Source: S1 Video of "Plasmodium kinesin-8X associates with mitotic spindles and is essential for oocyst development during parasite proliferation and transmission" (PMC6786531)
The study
The authors examine the biochemistry of kinesin-8X, its location in the cell through the parasite life cycle, and what happens when its gene is deleted. Deletion parasites are compared with the parental control line, WT-GFP (P. berghei ANKA 507cl1, which expresses GFP).

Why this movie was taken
It is the control for a motility test of ookinetes, the elongated, 'banana-shaped' stage that forms after fertilisation and crosses the mosquito gut wall. This file shows WT-GFP, with kinesin-8X intact; a companion movie shows the deletion line. Ookinete culture was mixed with an equal volume of Matrigel, placed under a sealed cover slip and left to set at 20°C for 30 min. It is a single greyscale panel with no fluorescence colour, clock or scale bar in the frames shown. The methods give one frame every 5 s for 150 cycles, but the file has 200 frames, so its exact timing is unsure.

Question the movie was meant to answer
Do control ookinetes change position or shape in Matrigel over time, and if so, how?

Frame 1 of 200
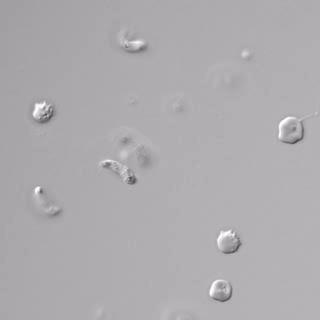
This culture holds malaria ookinetes, the motile zygotes that must leave the mosquito's blood meal and cross the gut wall. In other work, an ookinete glides without cilia or a crawling front: an actin–myosin motor beneath its plasma membrane pulls surface adhesins such as CTRP rearward, and their grip on the surroundings drives the cell forward, apical end first. Subpellicular microtubules and the inner membrane complex keep the body stiff and curved, so in a three-dimensional gel ookinetes typically corkscrew. Matrigel supplies that grip here, and the test is whether parasites with intact kinesin-8X glide, giving a baseline for the deletion line.

At least three cells have the elongated, curved ookinete form, so transformation from the round zygote has gone far in them. The central one lies mostly in the focal plane, with dark granules, probably haemozoin pigment, concentrated toward its broader end; I would guess the narrower end is apical. The other two are only partly in focus, as expected of cells tilted through the gel. The rounder cells, some crenated and one trailing a thin filament, are probably mostly red blood cells and can serve as passive references for drift. One frame cannot show whether any ookinete is gliding.

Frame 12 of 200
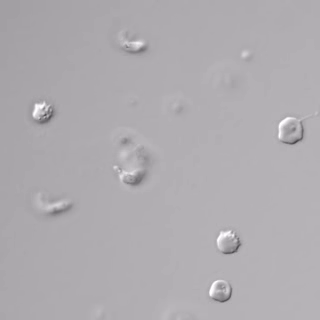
Two ookinetes are gliding, while the neighbouring red cells hold their positions, so this is active movement and not drift of the gel. The central parasite advances with its broader, pigmented end in front: that end swings round and partly leaves the focal plane as the narrow end is drawn along behind by roughly a quarter of a body length. The left-hand ookinete likewise extends its leading end, the one nearer the central cell, along a curve while its rear follows and blurs.

Since ookinetes glide apical end first, my guess that the narrower end was apical now looks wrong.

Both bodies change focus along their length as they turn, which fits a curved cell rotating along a corkscrew path, probably driven by the actin–myosin motor. The central cell also pinches near its rear. The pinch stays almost in place in the gel while the tail slides toward it and shrinks to a bead, so the body is probably being drawn through a fixed ring; tilt alone would not hold the waist still. In other work, stationary ring constrictions are described along moving ookinetes, and in the related parasite Toxoplasma they mark a zone where the cell grips and pulls on the matrix (PMC9839348). The uppermost ookinete barely moves, so gliding is not uniform even in control parasites.

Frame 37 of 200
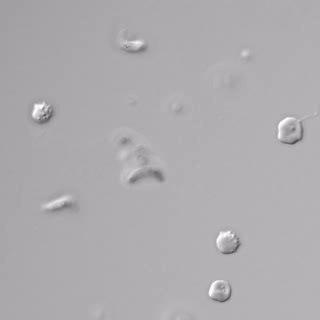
The central ookinete is corkscrewing through the gel, advancing about half a body length while the red cells stay put. Its arc first opens one way, then looks nearly straight, and finally opens the opposite way. A banana rolling about half a turn on its long axis would do this, so the crescent probably keeps its curvature and only its orientation changes. In other work, ookinetes follow a left-handed helical path attributed to their twisted, microtubule-braced shape (PMC4286792); a single focal plane cannot show handedness here.

Early in this turn the bead behind the waist shrinks to nothing while the waist itself scarcely shifts, leaving an even crescent. The cell has therefore probably pulled its tail clear of the ring it was passing through.

The left-hand ookinete creeps forward only slightly, its hooked rear straightening from view as it too probably rolls. The uppermost one remains stationary.

The blurred bodies above the central cell stayed behind, so they are separate material.

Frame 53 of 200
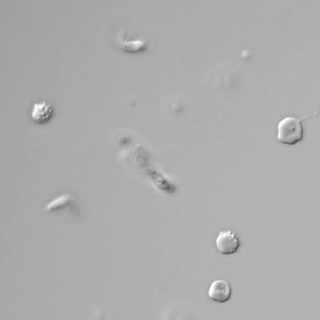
The central ookinete continues its corkscrew, and this turn takes it through depth as well as across the field. The end farther from the left-hand ookinete leads: it dips and sharpens while the trailing half blurs, then the rear is drawn in behind and the whole cell advances by roughly a third to half a body length. Its arch gives way to a nearly straight rod on a new diagonal heading. A stiff crescent rolling about a quarter turn, until its curve points along the line of sight, would explain this, though some real bending cannot be excluded. Dark granules, probably haemozoin, come into focus in the leading half, supporting the earlier view that the pigmented end is in front.

The left-hand ookinete moves more slowly: its near tip shifts forward slightly while a blurred limb appears at its far end, probably its curvature rotating into view. The uppermost ookinete and the red cells stay put, so gel drift cannot explain either movement.

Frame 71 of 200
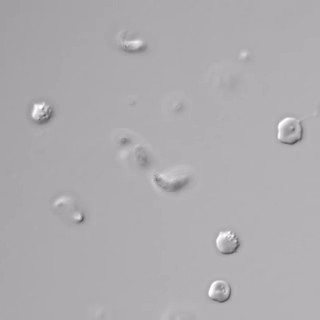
The central ookinete rolls on through its corkscrew, its near-straight profile opening into a crescent as the leading end swings away from the lower red cells and blurs out of focus. Over the last two intervals its outline has gone from arch to rod to cup, which is what a stiff banana would show over about half a turn on its long axis. Most of this turn comes early; afterwards the cell creeps, gaining only about a quarter to a third of a body length in all, so rotation and forward progress need not look equally fast in projection.

Its granules now show best in the trailing half, so pigment position is not the reliable marker of the front I suggested.

The left-hand ookinete glides along a curve through depth: its formerly sharp rear draws in and fades while the opposite tip rises into focus, probably the apical end leading. The uppermost ookinete remains still, as do the red cells.

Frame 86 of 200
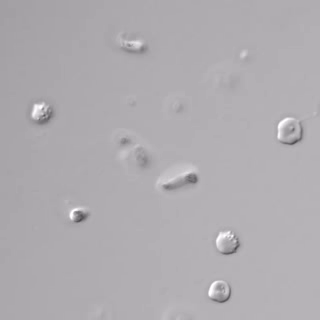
The two motile ookinetes keep gliding, and both now move largely through depth. The central cell rolls steadily on its long axis: its cup-shaped crescent flattens into an almost straight rod, as a stiff banana would after about a quarter turn. It advances only about a quarter of a body length, with the end farther from the left-hand ookinete still in front. That end sharpens into a granular knob while the trailing tip loses its hook. Granules, probably haemozoin, now show at the front again, so where they stand out probably depends on which part is in focus. The narrowing behind the knob could be tilt or a local squeeze by the gel.

The left-hand ookinete probably threads almost end-on through the focal plane. Its small in-focus tip broadens nearly in place into a round, granular profile while the distant limb fades, as if the thicker body were following the tip. Sideways displacement alone would underestimate this movement. The uppermost ookinete and red cells stay put.

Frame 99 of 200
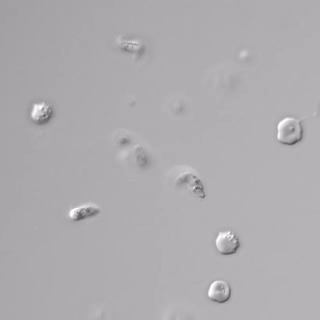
The central ookinete makes the next turn of its corkscrew, swinging its leading end toward the crenated lower red cell and bringing it into sharp focus as a tapered, granular front with a small nub, probably the apical tip. The rear draws in and blurs, so the cell gains nearly half a body length along a bent path. Its near-straight profile becomes a hook, as expected when a stiff crescent rolls its curve back into view, although the sharp angle leaves room for some true flexing.

The left-hand ookinete levels out: its almost end-on, round profile lengthens into a granular rod as the end nearer the central cell extends and the blunt end barely shifts. Which end leads is unclear, so my reading of the body following the small tip is uncertain.

The uppermost ookinete is no longer still: one blurred limb fades while another emerges at the opposite end, probably as it rolls or begins threading through depth. The red cells stay fixed.

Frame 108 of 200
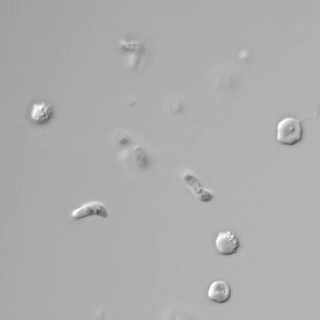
The left-hand ookinete now shows its direction: the end nearer the central cell leads, advancing by about a quarter of a body length while the blunt rear follows only slightly. Its short rod opens steadily into a full crescent with both ends in focus, as a stiff banana would when it levels out and rolls its curve into view. Dark granules, probably haemozoin, now lie toward the leading half, leaving a smooth, clearer rear.

The central ookinete continues its corkscrew. Its hook first unfolds into a rod as the rear rises into focus, then the front swells into a granular knob and turns away from the crenated red cell. The waist behind the knob stays nearly in place as the front extends beyond it, so squeezing through a tight spot in the gel gains some support, though tilt remains possible.

The uppermost ookinete's blurred limb lengthens while its granular part barely shifts, supporting slow rolling or threading through depth. The red cells remain fixed.

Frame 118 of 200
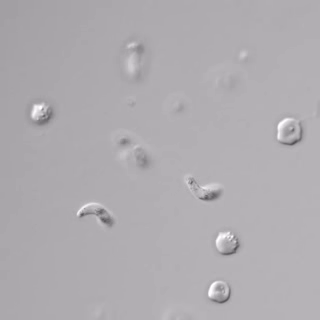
The central ookinete rolls its curve back into view while its body moves on past a fixed waist. A nearly straight, notched rod opens steadily into an angular crescent. Its front extends by about a quarter to a third of a body length, swinging farther from the crenated red cell and out of focus, while its rear shifts only slightly. The former waist becomes the inside of the bend, but that point stays within about a tenth of a body length as the front moves on and thickens beyond it. A narrowing on a simply tilted crescent would be expected to travel with the cell, so a real constriction, probably where the parasite grips the gel, gains support; rolling still explains the change from rod to crescent.

The left-hand ookinete slides along its own arc. Its leading end curves down and blurs while the rear draws in behind, but the crest of the arch stays almost in place, as when a curved cell follows a curved track. The granules travel forward with the leading half, confirming whole-cell movement.

The uppermost ookinete's blurred limb lengthens and thickens as its granular end contracts and fades, so it is probably threading through depth, limb first. The red cells remain fixed.

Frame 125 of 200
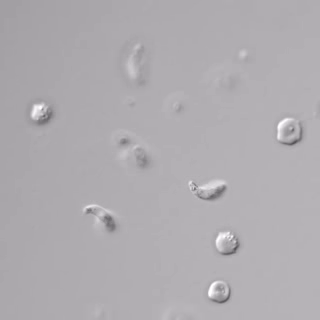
The central ookinete has now moved most of its body past the waist, leaving only a short, narrow, granular tail behind it. The waist stays at the same place in the gel as before, and the part in front of it is much broader than the part behind, as expected if the cell is being drawn through a ring where it grips the gel. The corkscrew also brings the leading end back toward the focal plane: it changes steadily from a blurred lobe to a clearly outlined, broad end. The cell gains only about a tenth of a body length in projection, and its angular outline softens into a shallow cup. Rolling probably accounts for the softening, while the fixed waist points to some real local deformation.

The left-hand ookinete keeps following its curved track. Its rear is pulled in faster than its blurred front visibly extends, and its arch flattens, as expected if it is rolling while the front heads out of the focal plane.

The uppermost ookinete loses its capped, bent end and becomes one continuous, still blurred crescent, with its limb reaching slightly farther from the former cap. This supports threading through depth, limb first, so all three ookinetes are now active among stationary red cells.

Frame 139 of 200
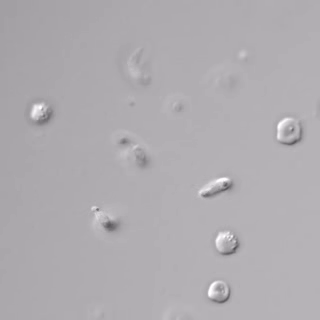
The central ookinete draws the last of its tail past the fixed waist as it rolls through another part of its corkscrew. The hooked tail shortens to a small point and disappears about halfway through the interval, with the waist still in the same place, so a whole body length has now passed it since it formed near the front. At the same time the cup flattens into a straight rod, as a curved cell would when its curve turns toward the line of sight. The rear gains roughly a quarter of a body length, while the front gains only about half that and becomes a rounded, granular end in focus. The same cup-to-rod change occurred between frames 71 and 86, so the cell is probably repeating a helical cycle of roughly 50 to 55 frames rather than bending at random.

The left-hand ookinete dives: its rear slides toward its nearly stationary, blurred front, shortening the arch to a small knob on a thin neck. Foreshortening probably explains this, though local constriction could contribute.

The uppermost ookinete stays in place but its blurred crescent opens and its rear end narrows, consistent with rolling. The red cells remain fixed.

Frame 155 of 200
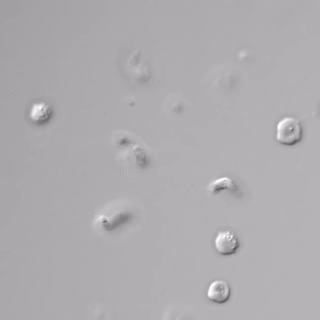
The two lower ookinetes both turn sharply by gliding front-first into new headings. The central cell's front curves down toward the crenated red cell and sinks out of focus, while its sharp rear is drawn in by about a third of a body length. Its rod opens steadily into an arch, much as the rod at frame 86 became a hook by frame 99. That fits another turn of the same corkscrew, with a curved cell rolling its arc back into view.

The left-hand ookinete makes the larger turn. Its dark front emerges as a blurred limb on a heading roughly perpendicular to the old one, and its knobbed rear slides into the bend, which hardly moves. The body passes through a V and then looks nearly straight, so it is probably following its front around a tight curve at another depth; some flexing is possible. The apparent stall of its front before this was therefore probably travel through depth.

The uppermost ookinete's narrow end fades and shortens slightly while its opposite, leading end begins to turn back alongside the body, so it is probably gliding slowly into a tight curve. The red cells stay fixed.

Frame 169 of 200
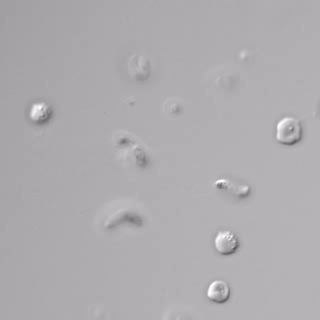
The central ookinete reaches much the same phase of its corkscrew as at frame 108. Its arch unfolds into a nearly straight, waisted rod as the blurred front rises steadily back into focus, while the granular rear is drawn in by about a fifth of a body length. This arch-to-rod change recurs after roughly 60 frames, close to the cycle I estimated, and at a different place in the gel. A waist lies again between front and rear and appears to hold its position as the front extends beyond it, as it did last time. The cell has therefore probably formed a new attachment ring for this turn; because the middle of the body is out of focus, tilt could account for part of the narrowing.

The left-hand ookinete glides about a quarter of a body length along its new heading. Its front extends and curves over, its rear follows and gradually loses focus, and the rod opens into an evenly blurred arch, so the rear has probably joined the front at another depth while the body rolls its curve into view.

The uppermost ookinete becomes a compact, two-lobed U: its rear limb shortens while the leading limb grows up the other side, so it is probably turning back on itself in a tight loop. The red cells stay fixed.

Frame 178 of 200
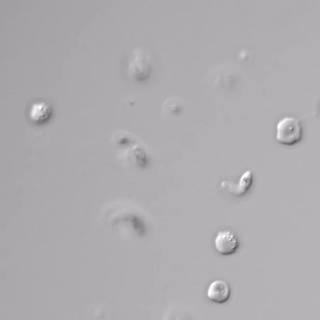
The central ookinete makes the next turn of its corkscrew, and again a waisted rod opens into an angular crescent, as it did between frames 108 and 118. The front swings away from the crenated red cell, slowly at first and then faster, moving by roughly half a body length, while the rear gains less than a fifth and sinks out of focus. This second match, about 60 frames on, strengthens the case for a curved cell rolling along a helical path. The rear shrinks to a small bead behind the waist, which scarcely moves, so body is probably still being drawn forward through a ring fixed in the gel. Granules, probably haemozoin, fade from view at the rear and appear in the front as it sharpens, confirming that focus decides where they show.

The left-hand ookinete keeps gliding around its curve: the front bends down, the rear draws in, and the whole body blurs further, so it is probably also leaving the focal plane. The uppermost ookinete's rear lobe fades as its leading lobe extends past it, so the two merge into a longer, tapered profile, consistent with continued turning in a tight loop. The red cells stay fixed.

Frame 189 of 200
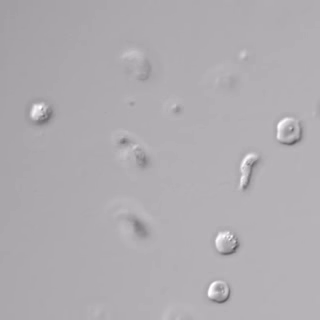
The central ookinete forms another constriction, this time at its front, and starts through it. Its rear limb is drawn in by about half a body length, then the front emerges as a small nub beyond a sharp waist. The nub swells into a bead and finally a hooked leading half as the rear portion shortens, while the waist holds nearly the same place among the fixed red cells. A waist that slides back along the body but stays put in the gel is hard to explain by tilt or rolling. It could be a tight spot in the gel, but a ring through which the cell grips and pulls the matrix is more likely, since in Toxoplasma such rings also form at the apical end and stay fixed as the body passes (PMC9839348). The pellicle must yield locally, and granules reappear in the advancing half. The corkscrew continues meanwhile: the cup straightens and begins to arch the other way about 52 frames after it last did so.

The left-hand ookinete creeps forward around its curve as its arched rear fades and draws in. The uppermost ookinete opens into a blurred hook as its leading limb curves over, probably still gliding in a tight loop.

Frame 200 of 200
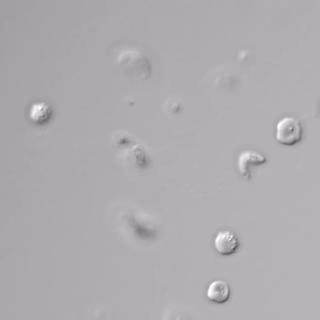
The central ookinete has nearly finished pulling itself through the constriction. The waist stays nearly fixed among the red cells while the bead behind it shrinks to a small nub, as it did behind earlier waists, supporting a ring of attachment fixed in the gel. The front advances mainly at first, swinging toward the neighbouring red cell as a tapered, granular tip, then nearly stalls while the rear is still drawn in, by roughly a quarter of a body length overall. Body passing the waist thickens the part in front of it, so this sharp bend probably includes local yielding of the pellicle as well as rolling. Where along the body the traction acts cannot be seen.

The left-hand ookinete's front reaches forward and its arch becomes a shallow cup as the rear fades, consistent with gliding and rolling. The uppermost one sharpens into an arch as its leading end curves farther over, with little net movement.

In this field, control ookinetes therefore do change position, by gliding and rolling at unequal rates. Most of the change in outline comes from rolling, with real, local constriction added to it.

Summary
Ookinetes glide with an actin–myosin motor under the plasma membrane that works through surface adhesins, as known from other work; here only the resulting motion is visible. The central ookinete corkscrewed forward throughout, its profile passing through arch, rod and cup as a curved cell would when rolling. The same change from cup to arch came near frames 24, 83, 135 and 187, so one turn took about 52–60 frames and carried the cell about one body length. Several times its body also slid past a waist that stayed almost fixed in the gel, most clearly at frames 7–18, 103–131 and 184–200. Its net displacement was a little over three body lengths. The left-hand ookinete covered roughly two, turning sharply between frames 139 and 155 and later leaving focus. The uppermost one hardly moved until about frame 86, then turned through depth and probably glided round a tight loop, with a net shift of only about half a body length. Red cells stayed almost fixed, so the parasites moved actively. At the stated 5 s per frame the movie would span nearly 17 min, but that timing is unsure.

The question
Control ookinetes do change position. Frames 1, 71, 118, 155 and 200 show the two lower cells progressing among nearly fixed red cells, so for position the movie answers clearly, although only three ookinetes are in view and one made little progress. For shape the answer is partial. Most changes of outline fit a curved cell rolling and tilting through a single focal plane. The waists that stay fixed while the body passes are the best evidence for real deformation. The movie cannot give a reliable speed without scale and timing. It cannot show what kinesin-8X contributes without the deletion line; an ookinete in that companion movie also glides with alternating bent and straight profiles, but one cell does not establish equal motility.

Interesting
1. The central ookinete's waist stayed within about a tenth of a body length while the body passed through it (frames 103–131), and similar waists formed before and after. Stationary constrictions have been described in ookinetes, and in Toxoplasma they mark a ring where the parasite pulls inward on the matrix, typically once per body length (PMC9839348). A ring of attachment is therefore more likely than a chance tight spot in the gel. I am fairly confident that the waist is real and moderately confident of the cause. Tracking beads in the gel around ookinetes would test it.

2. The central ookinete's views recurred every 52–60 frames to the end, including through the last constriction, so rotation and advance seem coupled. Published ookinetes in Matrigel make left-handed helices with a period of about 1.6 min (PMC4286792). At 5 s per frame this cell would take about 4.5 min, so either it was slow or the file's frame interval is shorter. My confidence in the cycle is good for this one cell. Three-dimensional tracking of many cells would give pitch and handedness, and mutants with altered cytoskeletal shape would test the cause.

3. The uppermost ookinete was nearly still until about frame 86, then turned in a tight space without travelling far. It may have activated late, since the cGMP-dependent kinase PKG keeps calcium high enough for gliding (PMC3942320), or lacked a productive grip. The late onset is fairly clear, but the cause is a guess. Calcium-reporter imaging, with and without PKG inhibition, would help separate these.

